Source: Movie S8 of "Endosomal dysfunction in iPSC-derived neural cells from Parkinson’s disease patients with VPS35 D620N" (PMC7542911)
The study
The authors make induced pluripotent stem cells from blood cells of Parkinson's disease patients carrying the VPS35 D620N mutation and of healthy controls, differentiate them into neural cells including dopaminergic neurons, and examine endosomes in them. VPS35 is a component of the retromer, a complex that sorts cargo at endosomes.

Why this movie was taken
It is the patient example for late endosomes; a companion movie shows a healthy control. A patient-derived neuron, at about 42 days of differentiation, expresses RFP-Rab7a, which marks late endosomes; the signal is shown in greyscale as bright spots. Cells with long, thin processes were chosen as neurons, and vesicles were followed in the neurites. Live confocal imaging (LSM880) at 37 °C, 16 to 24 h after transduction with the baculovirus carrying the reporter. Single panel, 60 frames about 1 s apart; printed clock 0 to 58.951 s. Scale bar 5 µm. The small coloured bar is a time scale.

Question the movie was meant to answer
How do Rab7a-positive vesicles behave over one minute in a neuron carrying the VPS35 mutation?

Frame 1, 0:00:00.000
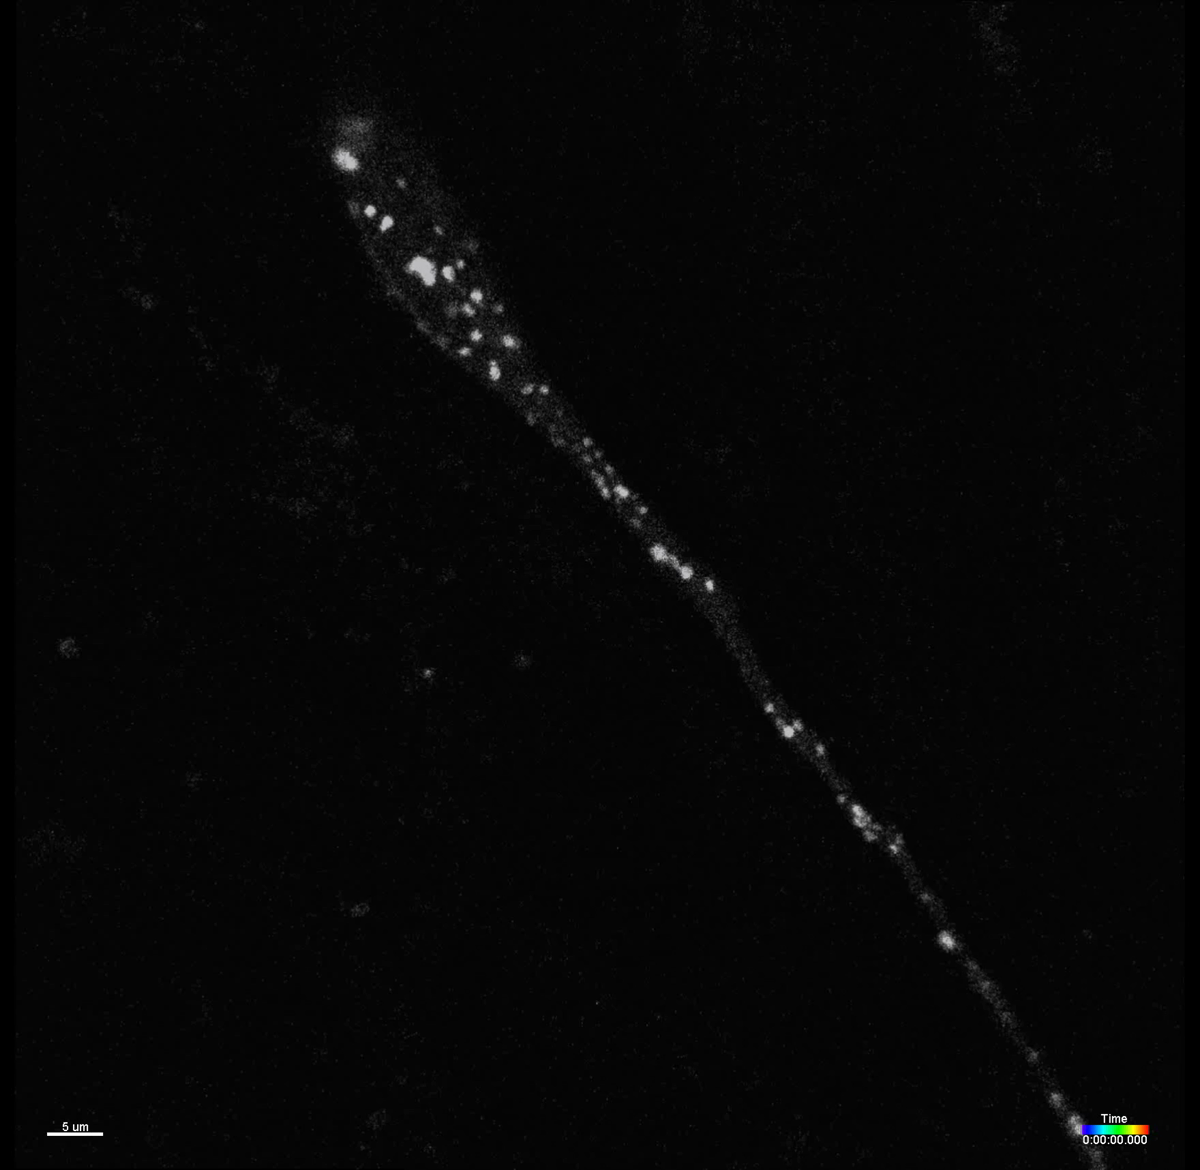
This neuron sorts and degrades endocytosed cargo through late endosomes, and RFP-Rab7a marks these compartments. From other work, GTP-bound Rab7a sits on the endosome membrane and recruits effectors: RILP, which engages dynein for travel toward the cell body, and FYCO1, which engages kinesin for travel outward. It also helps recruit retromer, the VPS35-containing complex that rescues receptors from degradation. The D620N mutation is reported to weaken retromer's link to the WASH actin complex, so cargo sorting, and perhaps endosome size or movement, could be altered. The next minute tests the movement.

At the start, the cell body holds the largest Rab7a compartments, including an irregular one about 2 µm across that is probably several endosomes pressed together or a swollen one. Smaller endosomes crowd into the tapering base of the neurite. Beyond it, they sit singly or in clusters along a process 1–2 µm wide, separated by stretches with few endosomes. The faint haze filling the cell is probably cytosolic Rab7a, perhaps increased by overexpression. Concentration near the soma fits the usual maturation of late endosomes as they move inward, but one frame cannot show direction or speed, nor can this cell alone attribute anything to the mutation.

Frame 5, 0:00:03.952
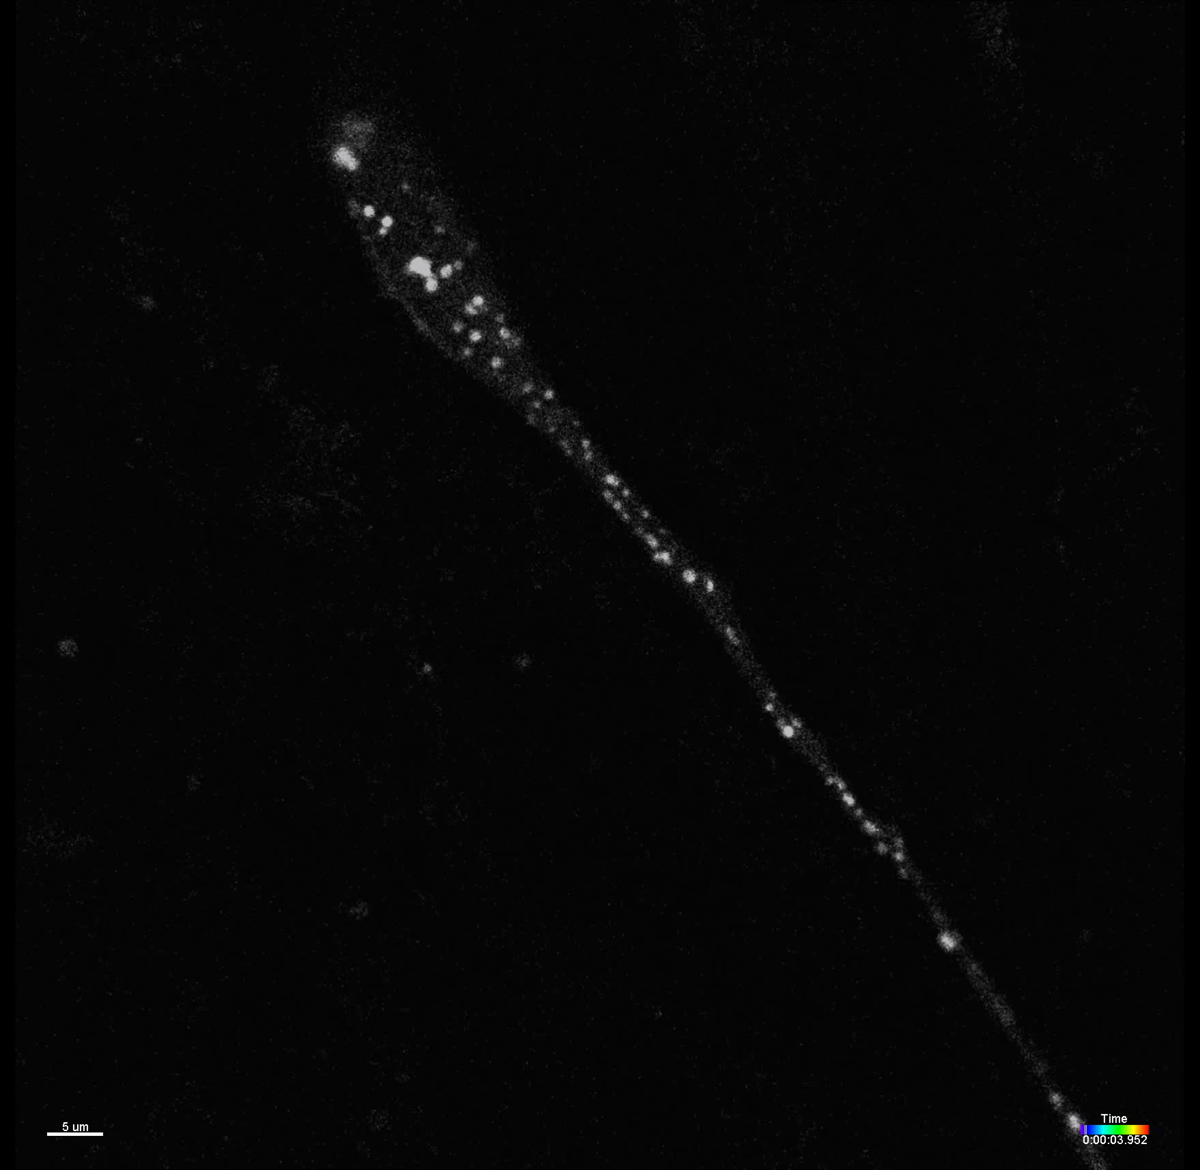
The neuron is already moving some Rab7a endosomes along its neurite while holding others in place. One small endosome emerges beyond the cluster where the process narrows, then enters the previously almost empty stretch, heading away from the soma. It covers roughly 2–3 µm in the last second, too directed and fast for diffusion of an organelle, so a motor is probably pulling it along microtubules. Kinesin is the likely one if these are mostly plus-end-out, as in axons; dendrites have mixed polarity.

Farther out, another endosome advances about 3 µm outward over the whole interval, and the clump ahead of it loosens into a string. Yet the brighter endosomes on either side barely move, perhaps because they are tethered or their opposing motors are balanced. Outward runs show that traffic here is not simply one-way maturation toward the soma.

In the cell body, the large irregular compartment now shows a distinct lobe, favouring several touching endosomes over one swollen one, although fission remains possible.

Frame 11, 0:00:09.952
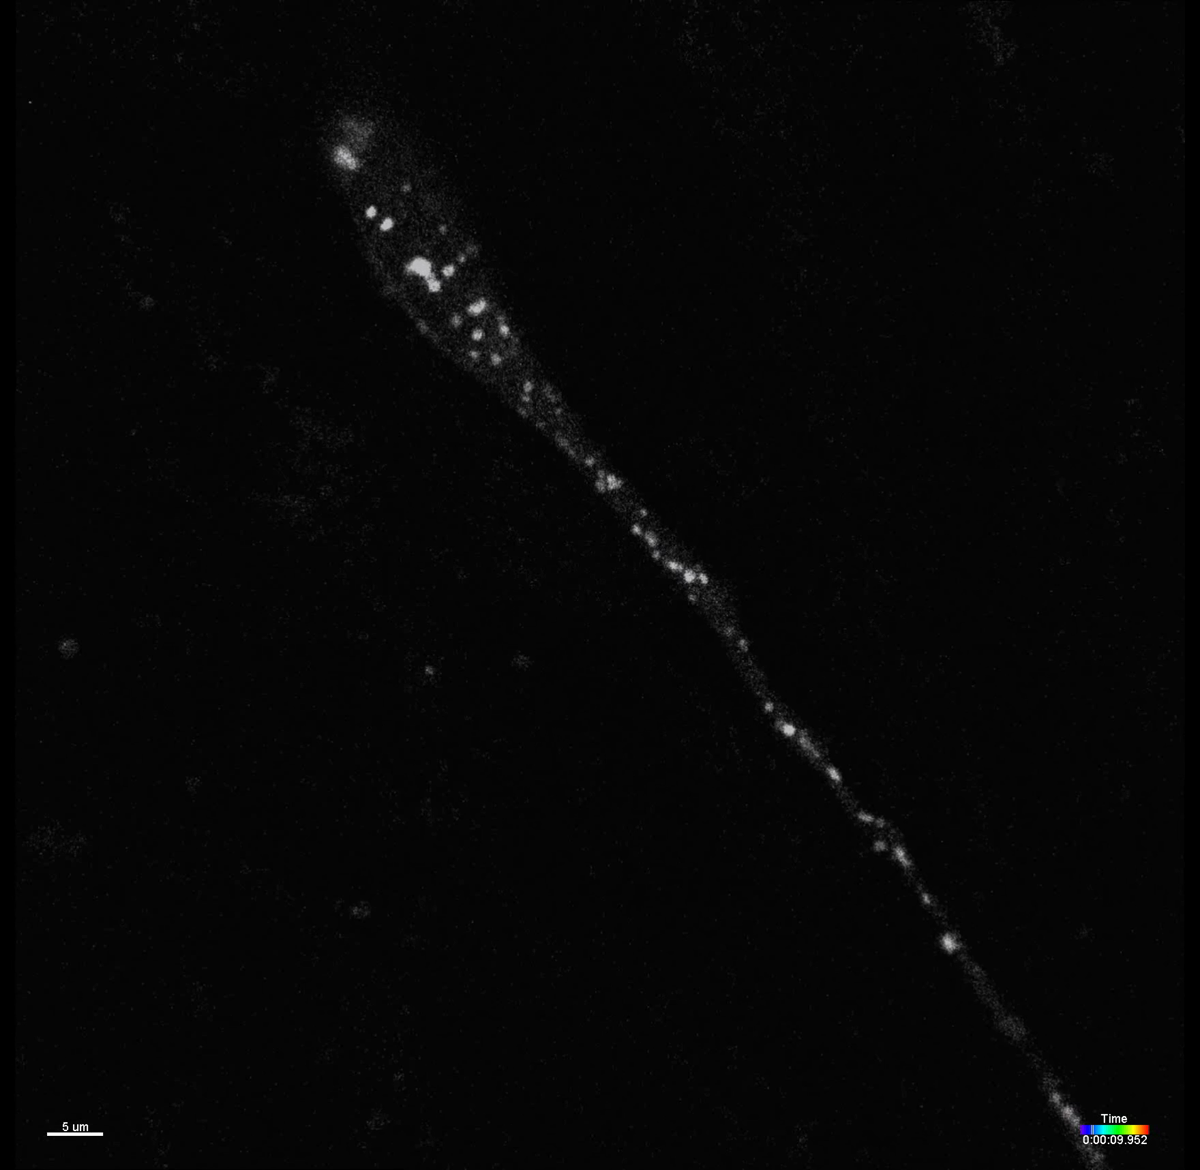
The neuron is moving neighbouring late endosomes in both directions along the same neurite. The endosome that entered the sparse stretch goes on outward for about 5 µm, nearly to the bright stationary one, then apparently turns back and covers most of that distance in two or three seconds. At one frame per second, a swap with a neighbour cannot be excluded, but a reversal would fit one endosome carrying both kinesin and dynein, with the balance tipping between them.

Farther out, a bright endosome creeps about 2.5 µm toward the soma, leaving the string, which breaks into smaller groups. Another leaves the outer cluster outward, then slows before the next stationary endosome. Slowing near resident endosomes may reflect crowding or shared tethers.

The large stationary endosomes hold their places, and endosomes gather closer together where the process narrows. In the soma, the lobed compartment has neither separated nor rounded up, so its parts probably remain docked.

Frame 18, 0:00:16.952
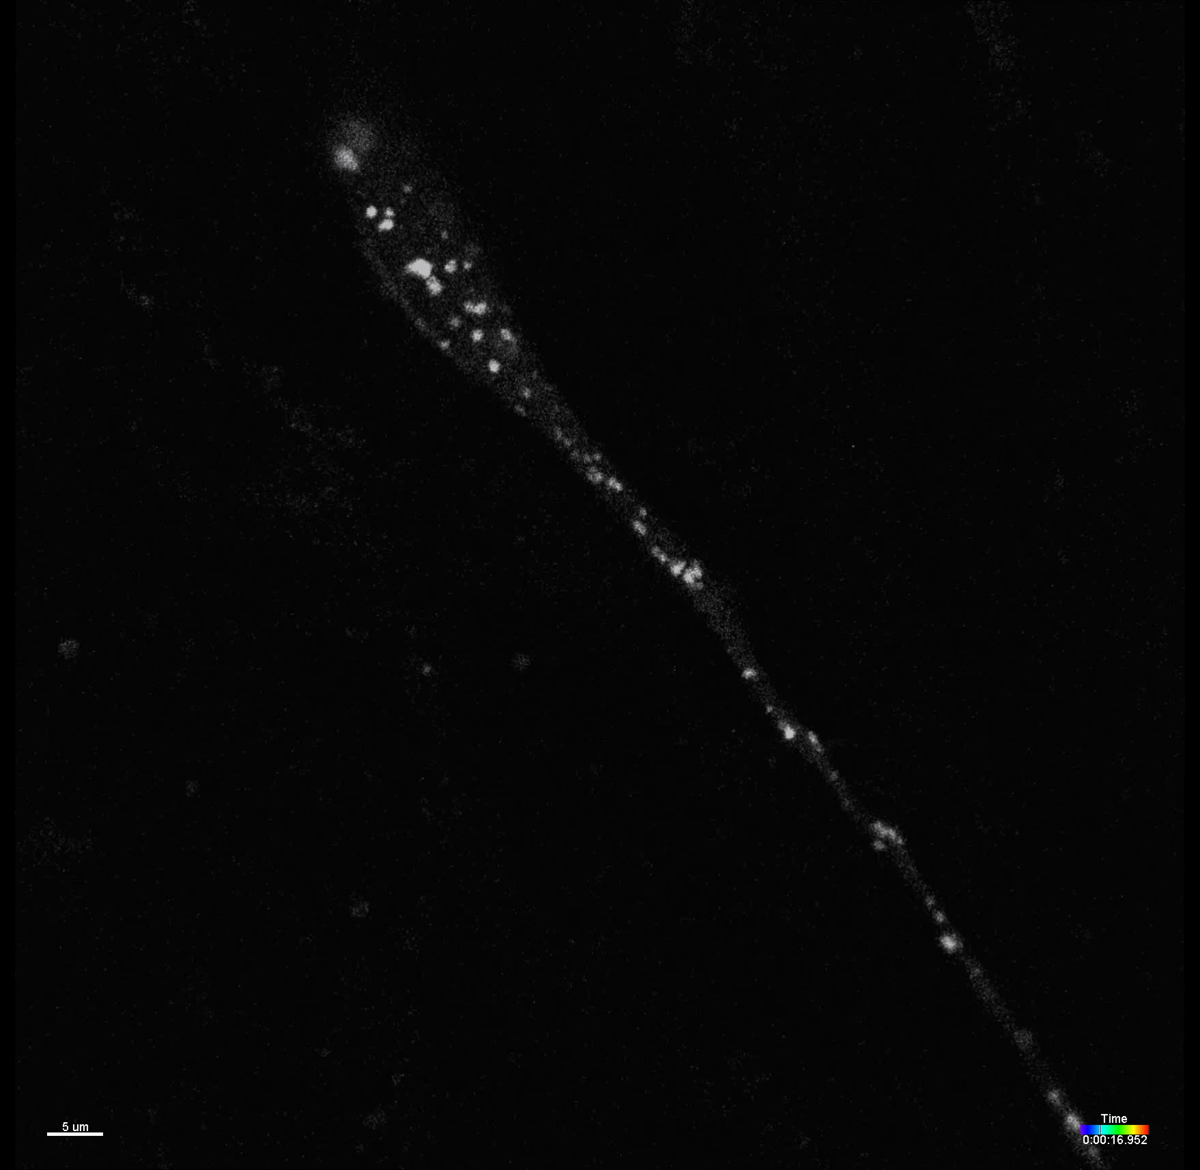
The neuron runs opposed traffic through its sparse stretch while the outer string regathers. The endosome that had turned back continues inward about 6 µm in four seconds and rejoins the cluster at the narrowing. On the way it crosses another, which leaves that cluster and travels about 8 µm outward, so endosomes driven in opposite directions can pass within this thin process. A third, which had sat beside the large stationary endosome, moves inward nearly 4 µm and meets the outward one, and the two end as one brighter spot. They could be docking or fusing, but simple overlap looks the same.

The bright endosome already creeping somaward continues about 3.5 µm in seven seconds, ending about 2 µm short of the large stationary endosome. Its average of roughly 0.5 µm/s with few long pauses suggests sustained motor pulling, probably by dynein if microtubules are plus-end-out.

Farther out, the scattered string regathers into a compact cluster, so its earlier loosening was reversible. Such gathering may reflect tethering or local crowding. The large endosome beyond it stays put, as does the lobed compartment in the soma, whose parts remain attached.

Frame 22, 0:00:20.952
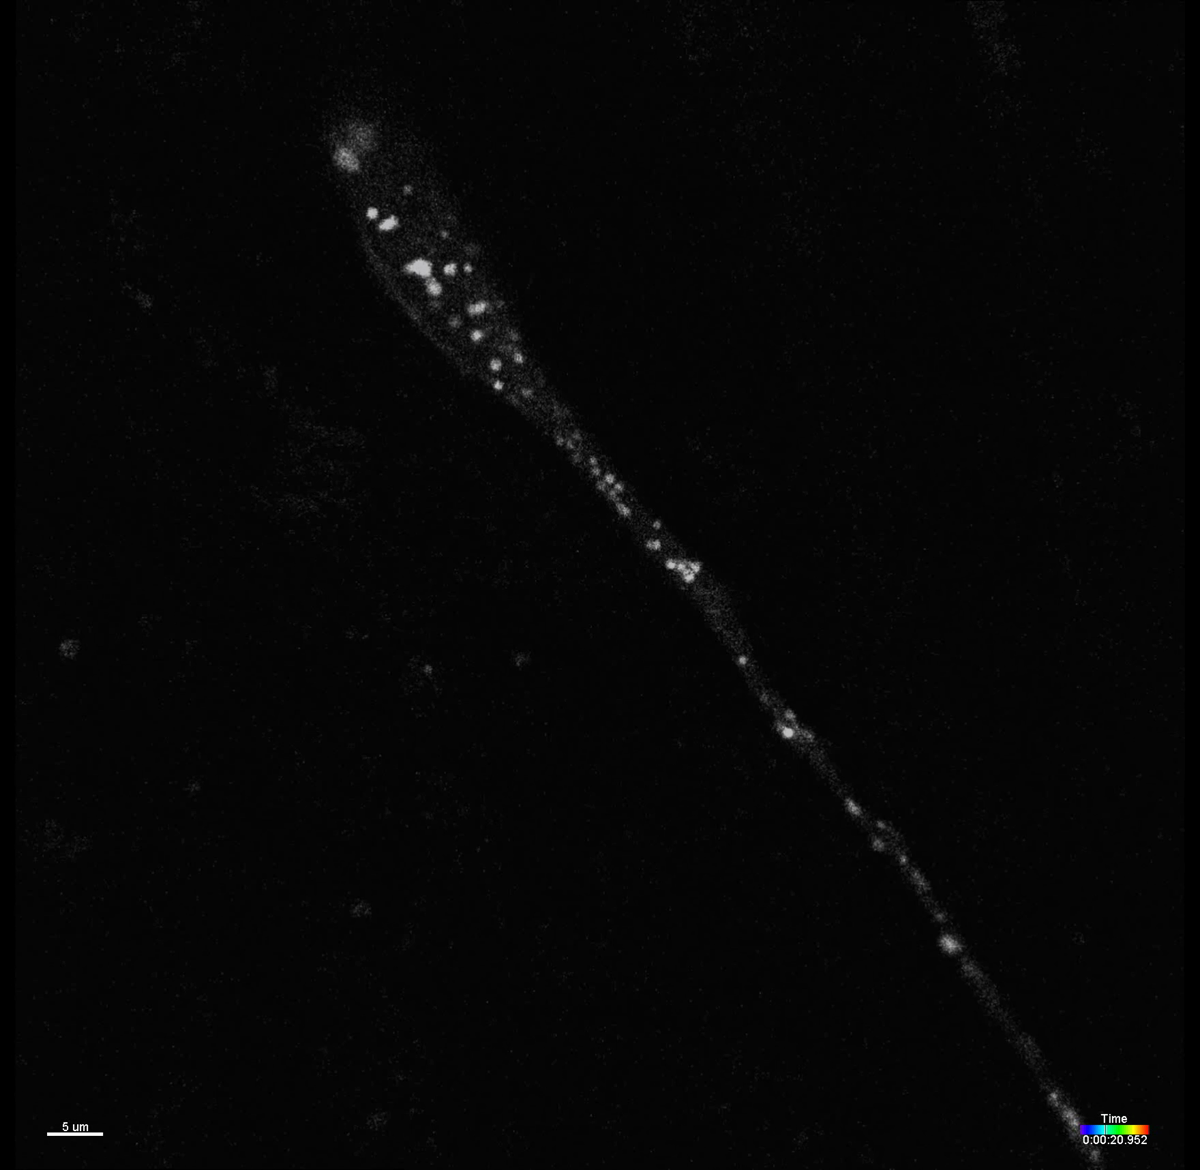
The neuron now lets late endosomes pass one another and undoes some of the gathering of the last interval. In the sparse stretch, the single brighter spot resolves into two within a second, and each endosome goes on in its former direction: one drifts about 1 µm somaward, while the other moves nearly 4 µm outward to the area beside the stationary endosome. They had therefore probably overlapped or briefly docked rather than fused. The bright somaward traveller draws level with this stationary endosome along one side of the process and comes out about 1 µm beyond it toward the soma, covering roughly 3 µm in four seconds. A swap with a docked partner is possible, but the steady path favours one endosome passing, so a stationary endosome does not block the track.

Farther out, the compact cluster breaks up again: one endosome leaves somaward by about 3 µm, and others string outward. Another reaches the distal stationary endosome and apparently re-emerges beyond it, moving outward at over 1 µm/s. Near the neurite base, one endosome moves outward about 2 µm past neighbours that stay. Closely spaced endosomes thus move independently, favouring motor balance set on each organelle over bulk flow. The distal stationary endosome and lobed soma compartment hold firm.

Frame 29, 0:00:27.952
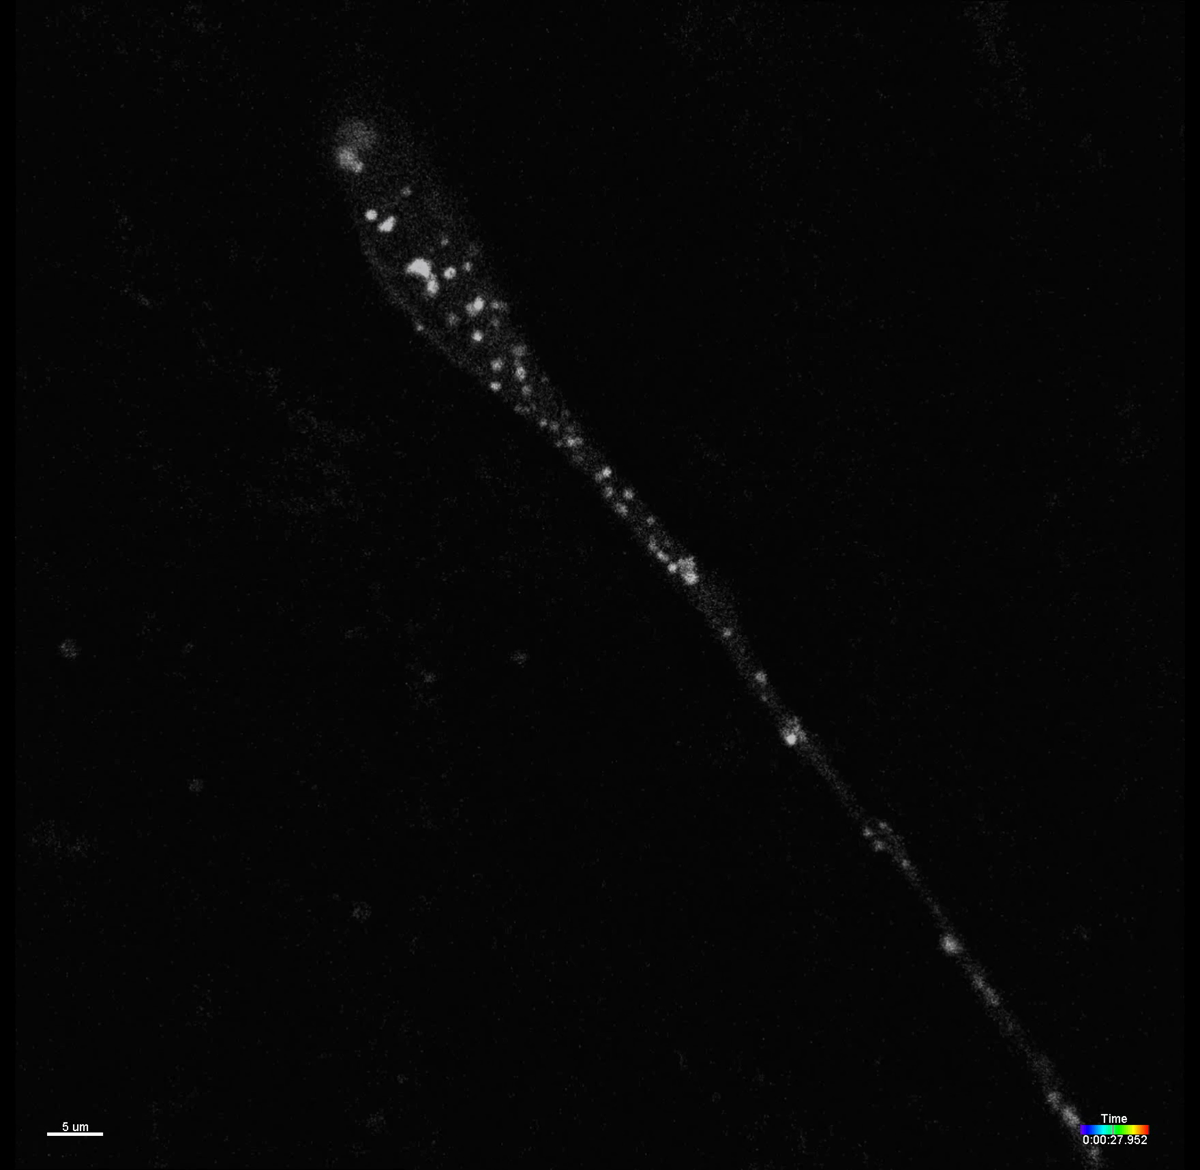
The neuron now drives long runs in both directions at once. The endosome that had left the outer cluster continues somaward for about 8 µm, reaching the bright stationary endosome by the end. Its average exceeds 1 µm/s, within the range reported for dynein-driven transport. Midway, a fainter endosome steps out toward it and the two signals become hard to separate, so they may have passed or docked.

Outward, a dim endosome from the same cluster reaches the distal stationary endosome in about three seconds. One emerges beyond it within about two seconds and keeps the same pace, covering roughly 12 µm in all at about 1.7 µm/s. It is probably one endosome passing the stationary one, pulled by kinesin if microtubules are plus-end-out, so this site is not a barrier either.

On the somal side, the bright endosome that had drawn past the nearer stationary one goes on inward over 4 µm, while the one ahead advances under 3 µm. These different speeds again favour control on each organelle.

The cluster where the process narrows persists, with others lined up behind it. In the soma, a small endosome travels about 4 µm along the cell edge, away from the neurite, and the lobed compartment remains joined.

